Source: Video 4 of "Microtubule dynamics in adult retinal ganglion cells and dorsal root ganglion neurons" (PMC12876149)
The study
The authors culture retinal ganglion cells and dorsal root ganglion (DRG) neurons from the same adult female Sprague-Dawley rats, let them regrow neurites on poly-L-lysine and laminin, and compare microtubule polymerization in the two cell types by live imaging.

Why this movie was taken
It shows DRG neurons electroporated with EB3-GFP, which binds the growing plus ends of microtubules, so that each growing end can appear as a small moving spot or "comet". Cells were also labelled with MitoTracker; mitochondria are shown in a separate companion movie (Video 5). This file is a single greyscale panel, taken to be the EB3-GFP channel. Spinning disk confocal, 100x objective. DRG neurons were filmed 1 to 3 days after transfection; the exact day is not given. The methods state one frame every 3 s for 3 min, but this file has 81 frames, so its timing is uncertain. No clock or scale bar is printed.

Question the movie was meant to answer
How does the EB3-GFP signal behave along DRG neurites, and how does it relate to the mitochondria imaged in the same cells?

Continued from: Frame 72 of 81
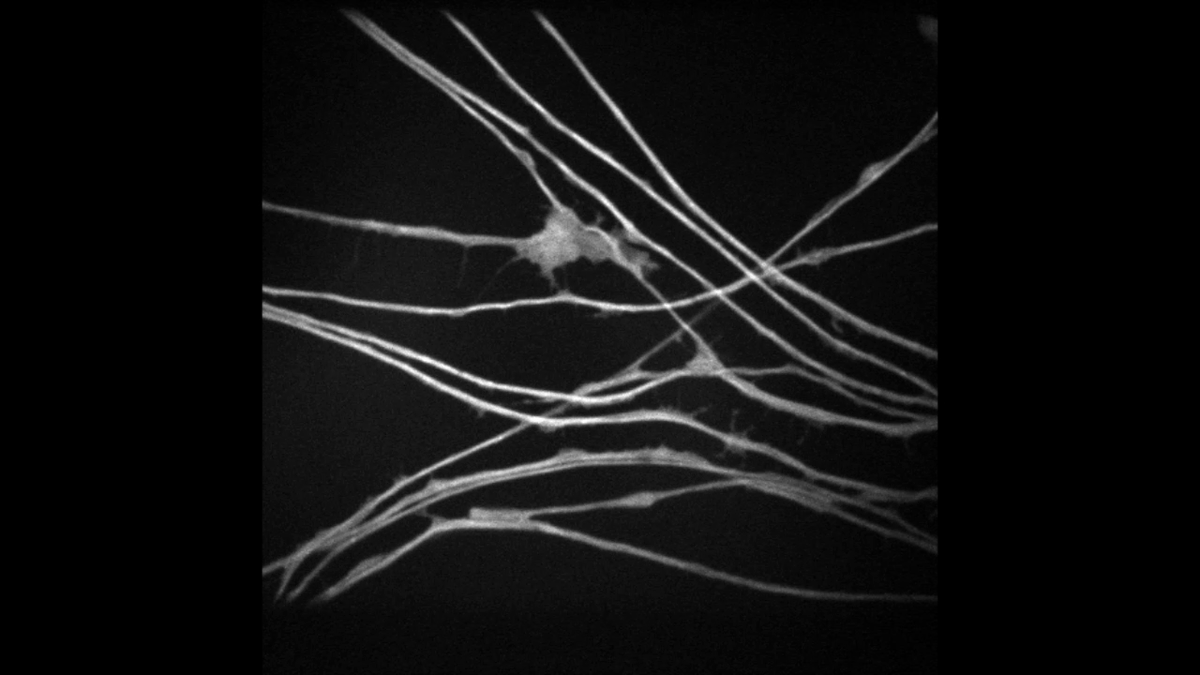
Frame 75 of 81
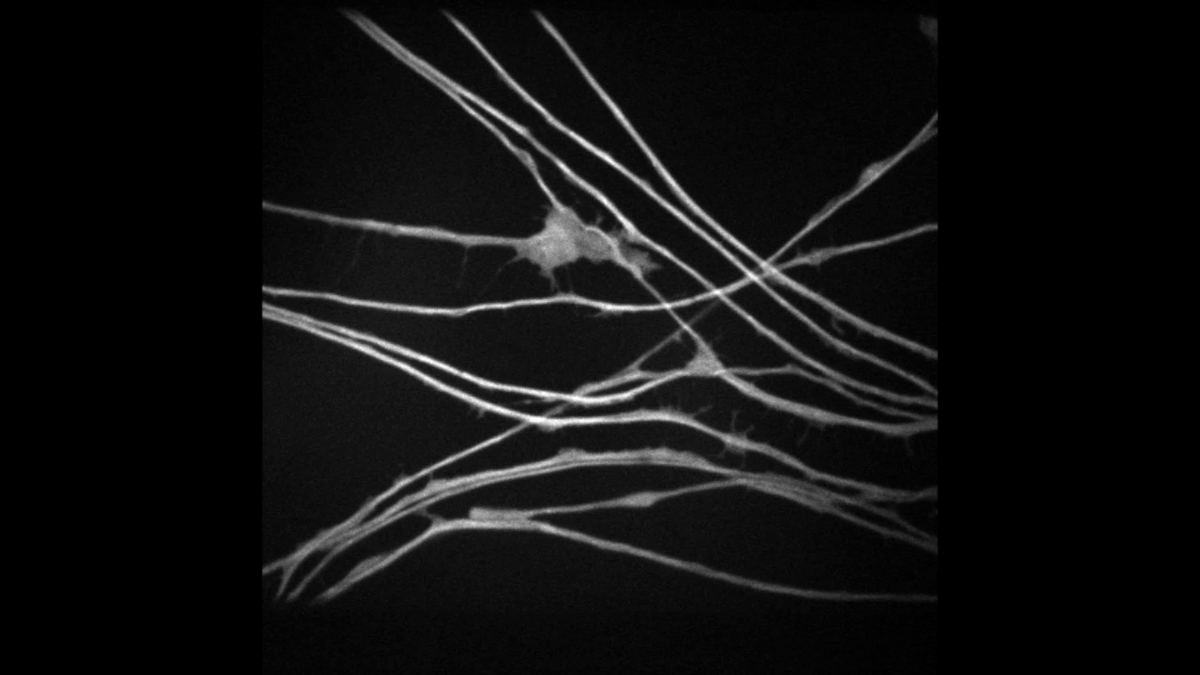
The strands joining the expansion to the neurite below become very thin and faint, and the small peak where they met the neurite flattens into a low, smooth swelling. The two strands stay separate throughout, and at least one can still be followed faintly to the shaft, so complete detachment is not shown. If the peak had been pulled out by tension, its flattening would fit a weaker pull. It could equally be a small membrane protrusion of the neurite that has been withdrawn. The shaft does not move any further, as expected if most of the pull that had bent it was already gone.

The other margins change little: the hanging protrusion and the long side filament persist, and the sheet beside the curved shaft stays ragged. Within the expansion, EB3-GFP remains diffuse, with only weak, stationary brightening. On several straight neurites, comets that were already under way continue in the same direction, so polymerization goes on along the shafts while the contact thins.

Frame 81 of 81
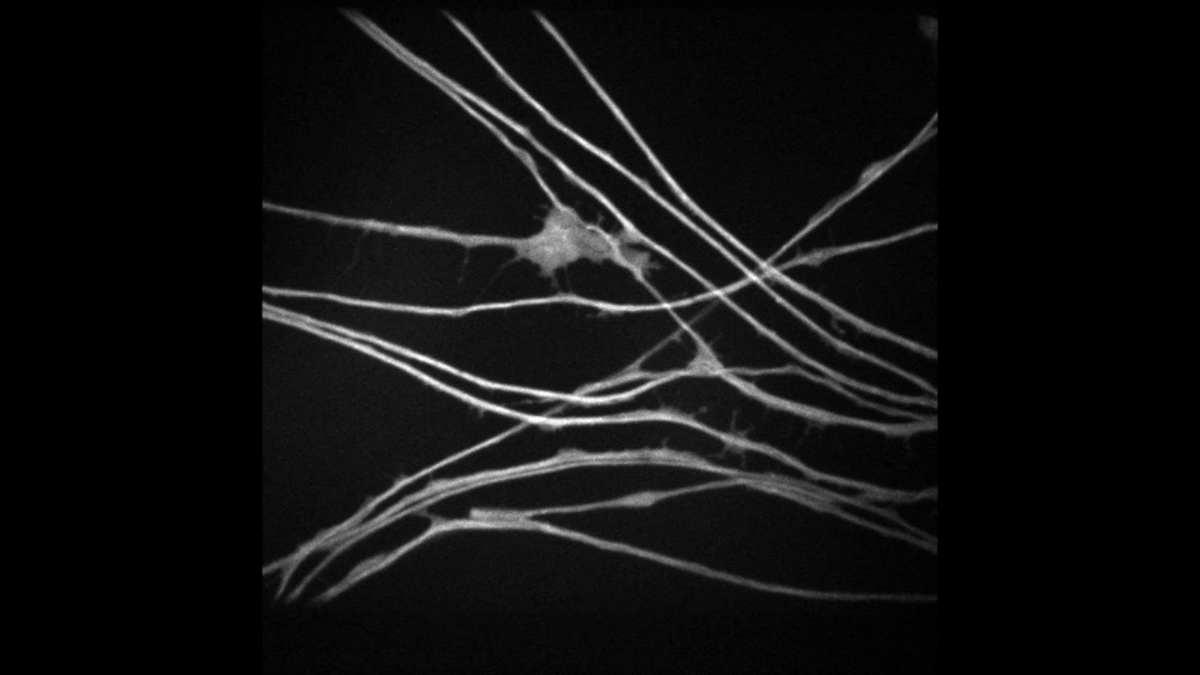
The expansion ends the movie still linked to the neurite below by fine strands, while its own lobe keeps pulling back. The lobe tip becomes blunter, but two faint strands still span the widened gap, and faint short spikes show on the far side of the neurite opposite them. The shaft keeps its straighter course, so contact has outlasted both lobe retraction and most of the pull. The spikes may mark a locally active actin site, though which cell makes them remains hidden by overlap.

The sheet beside the curved shaft remains a ragged lobe with finger-like tips, separated by a clear gap from the neighbouring neurite, and the long side filament persists.

Inside the expansion, small EB3-GFP spots brighten briefly and fade without travelling. In the straight neurites, comets are still advancing at the end, all the same way. Across the movie, growing ends therefore move through a bright background of soluble or lattice-bound EB3-GFP: in one shared direction along the straight neurites, and the opposite way inside the expansion. The margins change shape much faster than the shafts, except where the contact bent one. Any relation to mitochondria needs the companion channel.

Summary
Regrown adult DRG neurites keep polymerizing microtubules inside durable shafts while their margins, probably driven by actin, remodel. EB3-GFP fills the cells, but growing ends move through it as small comets. Timing is uncertain, so I give frame numbers (frame 81 would be about 4 min at 3 s per frame).

Most shafts hold their courses; those joined to the flat expansion drift slowly by up to about a neurite width. The expansion's lower lobe reaches the neighbouring neurite with two thin processes by frame 19, and a broad bridge forms by frame 25. A pore opens in it from about frame 28. The neurite bows toward the bridge until about frame 38, eases back as the bridge thins, and recoils between frames 56 and 61. It shifts about one neurite width in all. Two faint strands remain at frame 81. Contact thus outlasts its broad form and probably most of its tension.

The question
The movie answers the first half. About thirty comets can be followed for eight or more frames along the straight neurites, and all travel in one direction, advancing about one thin-neurite width every five frames. In adult mouse DRG explants about 95% of growing ends point outward (PMC11850000), so these neurites are probably axons running in parallel. This is inferred, because no soma or tip is in view. Soluble or lattice-bound EB3-GFP hides other comets, so their frequency is a minimum; with no scale bar, speed in micrometres cannot be given.

This file alone does not show mitochondria. In the companion Video 5, which shows the same field, most mitochondria stay put while some move along the neurites. Comets began and ended on mitochondria about half the time, no more often than expected from how much of the neurites mitochondria occupy (about 60%). The sample is small, so this shows no clear link rather than independence.

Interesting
First, growing ends inside the expansion follow one line again and again (frames 1 to 5, 12 to 15, 28 to 36 and 50 to 63), running opposite to comets in the straight neurites. A mitochondrion lies along much of the same line in Video 5, so both may use one microtubule bundle. The long neurite entering the expansion's side may send its plus ends in there. Confidence is high for the movement and low for the source; sparse labelling of single neurons with EB3 and tubulin would test it.

Second, the contacted neurite is bent and recoils as the bridge thins, while other neurites do not shift. Confidence is high for the movement and moderate for tension. Cutting the bridge with a laser, or relaxing actomyosin, should release the bend.

Third, one of two short spikes opposite the bridge lengthens by frame 35 and shortens by frame 45. Contact might trigger local actin assembly, or filopodia of the expansion might cross over. Confidence in a causal link is low, since faint spikes were there before the bridge formed. LifeAct imaging with cell-specific labels, comparing contacted and free sites, would help.

